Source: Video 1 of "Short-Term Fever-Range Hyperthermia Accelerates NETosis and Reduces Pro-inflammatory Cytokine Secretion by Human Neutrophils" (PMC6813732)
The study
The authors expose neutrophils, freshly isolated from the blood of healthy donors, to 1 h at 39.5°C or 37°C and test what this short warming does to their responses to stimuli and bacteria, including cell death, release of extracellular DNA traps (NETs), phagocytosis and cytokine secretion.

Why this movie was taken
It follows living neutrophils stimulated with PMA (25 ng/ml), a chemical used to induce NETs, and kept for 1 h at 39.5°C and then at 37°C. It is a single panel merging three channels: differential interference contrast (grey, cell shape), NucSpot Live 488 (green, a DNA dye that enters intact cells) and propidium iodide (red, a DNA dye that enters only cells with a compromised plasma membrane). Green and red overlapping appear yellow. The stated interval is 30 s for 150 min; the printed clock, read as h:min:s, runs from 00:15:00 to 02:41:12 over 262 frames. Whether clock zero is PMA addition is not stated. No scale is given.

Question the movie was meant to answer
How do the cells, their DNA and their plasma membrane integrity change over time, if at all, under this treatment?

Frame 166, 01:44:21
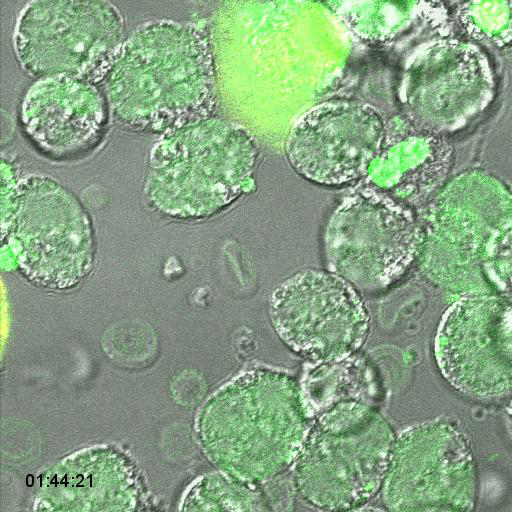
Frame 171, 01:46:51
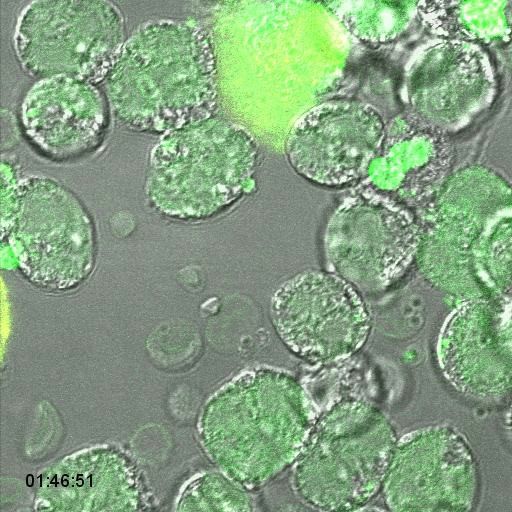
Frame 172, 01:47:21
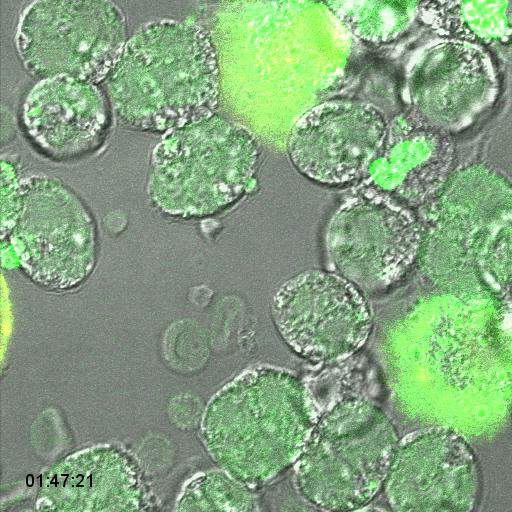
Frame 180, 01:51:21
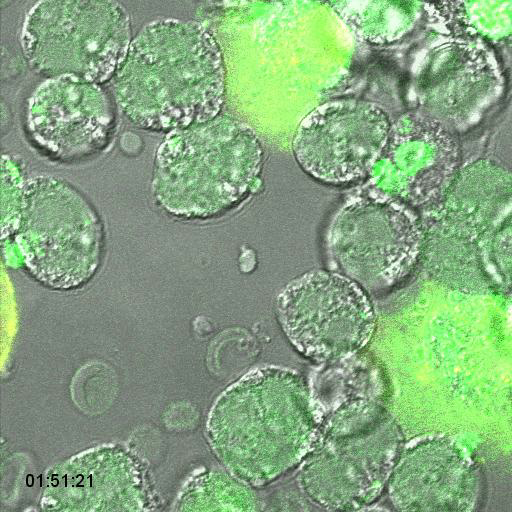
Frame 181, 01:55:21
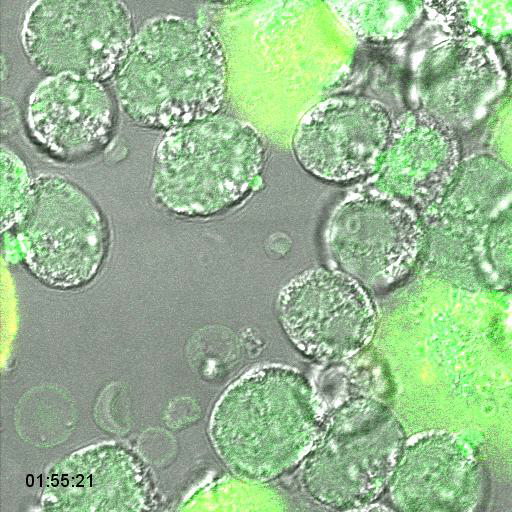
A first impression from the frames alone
Larger cells seem to throw wide DNA clouds, while small round cells expose DNA but keep it near the body. Frames: the upper-central, right-hand and lower-central cells are large when they rupture and produce clouds well beyond their outlines. The compact-ball cell, the small left-hand cell and the small cell that ruptures at 02:33:15 become dye-accessible but produce a ball or a smooth bulge. Most contained failures come late, after rounding, although the 02:20:15 burst is an exception. Inference: cell size, remaining adhesion or stored pressure may set the form of release, so counting membrane-compromised cells would not equal counting spread NETs. The sample is only a handful of cells, and age after dispersal is confounded with size.

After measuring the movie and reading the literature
Cell size does not explain contained DNA release
In one movie of PMA-treated neutrophils, 5 of 8 measured cells became leaky abruptly and pushed DNA beyond their edge while 3 of 8 became leaky over minutes and kept it in, and this did not follow cell size, the largest cell of all keeping its DNA in.

After PMA a neutrophil's lobed nucleus disperses, chromatin fills the cell, and the plasma membrane fails. The first reader saw that failure takes different forms and proposed that large cells throw wide clouds while small ones keep DNA close. The forms are real; the size rule is not supported.

What could not be tested comes first. This is one movie without a dye-free control or z-stack, and the paper's other two videos show fixed cells with bacteria. No cause can be established. At least 12 cells fail in view; 8 could be measured.

Of those 8, 3 spread DNA over an extra 1.3-2.0 cell areas, 2 over about half a cell area, and 3 by 0.16 or less. The largest cell, at the upper left and missing from the first reader's list, is contained. The compact ball came from a cell larger than the upper-central one that burst. Area against cloud gives a rank correlation of 0.24, p 0.57, and 0.14-0.38 across thresholds and times, so a weak size effect remains possible. Time since dispersal and clock time give 0.01 and -0.12.

One difference does line up: 5 of 5 spreading cells became dye-filled in 1-5 frames and 3 of 3 contained cells in 9-14, a separation that survives changing the measured region. It was found after looking, and a tear would naturally give both a fast rise and a wide cloud.

Evidence against this reading should be weighed. One-frame jumps overlap between the upper-left contained cell and the upper-right spreading one. The late measurement of the compact ball exceeds two spreading cells at low thresholds, probably through bleed from neighbouring clouds. Two unmeasured cells leaked slowly and then jumped during recording gaps, so a leak may be a stage before bursting, not a separate ending.

Crowding may limit the two intermediate cells. The dye is another rival: permeable DNA dyes are reported largely to block extrusion and leave round, swollen, propidium-positive cells, though 5 of 8 cells here extruded anyway.

The source text describes membrane disintegration and DNA release only; Figures S1 and S2 picture compact and spread forms without counting them, and Figures 1 and 2 do not address it. Rupture by swelling chromatin is known, as is dye entry before release.

The caution that dye-positive cells are not all spread NETs is sound but known. What remains is a small, untested lead in 8 cells.

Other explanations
1. Size sets the form (first reader): F, largest, is contained; rho 0.24. Not supported here; a weak effect is possible. 10%.
2. Crowding / free space: D and J fail abruptly yet spread little between neighbours; A and I spread on the open side. Against it as the whole story: F and H have open medium on part of their edge and do not spread. Contact was judged by eye, not measured. 50% as a contributor.
3. Dye suppresses extrusion: PMC8488397 reports that permeable DNA dyes largely prevent it, leaving round swollen PI-positive cells. Looks like F, G, H; but 5 of 8 cells here did extrude with the same dye. 40% as a contributor.
4. One optical plane: G's outline blurs as it fails, so cloud above or below could be missed; F's outline stays sharp. 15% as the main reason.
5. Contained cells are simply earlier in the process: K and C favour it; movie ends too soon. 35%.
6. Adhesion or stored pressure: not measurable in this movie.
7. Light damage: no unexposed field; cannot test.

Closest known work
Nearest: PMC8488397 (passages opened). Same: permeable dye plus PI, round swollen PI-positive cells without extrusion. Differs: TNF stimulus; no kinetics or size comparison in those passages.
PMC6138659 (passages opened): same PMA sequence, chromatin swelling, rounding, rupture and release. No contained, slowly leaking class or size relation in the passages read.
PMC13012954 (passages opened): separates DNA dispersed in the cell from extruded DNA, and notes that impermeant dye enters before extracellular release. So 'dye-positive is not a spread NET' is already known.
PMC6781793 (passages opened): PMA NETosis frequency does not depend on spreading area; cloud size not tested there.
PMC5423591 (passages opened): nothing decisive. PMC7132277 could not be opened.
Left as new: only the within-movie link, in 8 cells, of rise time with cloud extent and its lack of link to size.

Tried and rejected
Automatic edge tracing failed on F, G, H and J; replaced by hand ellipses checked by overlay. I's ellipse is slightly offset and K's too poor to use. No identical frames. Clock gaps at 180-181 and 195-196 hide onsets of C, K and F. A, B and D are clipped by field or neighbours, so their clouds are lower bounds. Green saturates, so DNA amount was not compared. J's cloud overlaps I's and has 15 frames of follow-up. The late G value is contaminated by neighbours. Size, time since dispersal and clock time were each tested and gave no clear relation. Non-permeabilised cells served as a control and stayed flat in red. Searches 15, 26, 27, 30, 31, 37 gave no direct match for leak versus tear in NETosis.

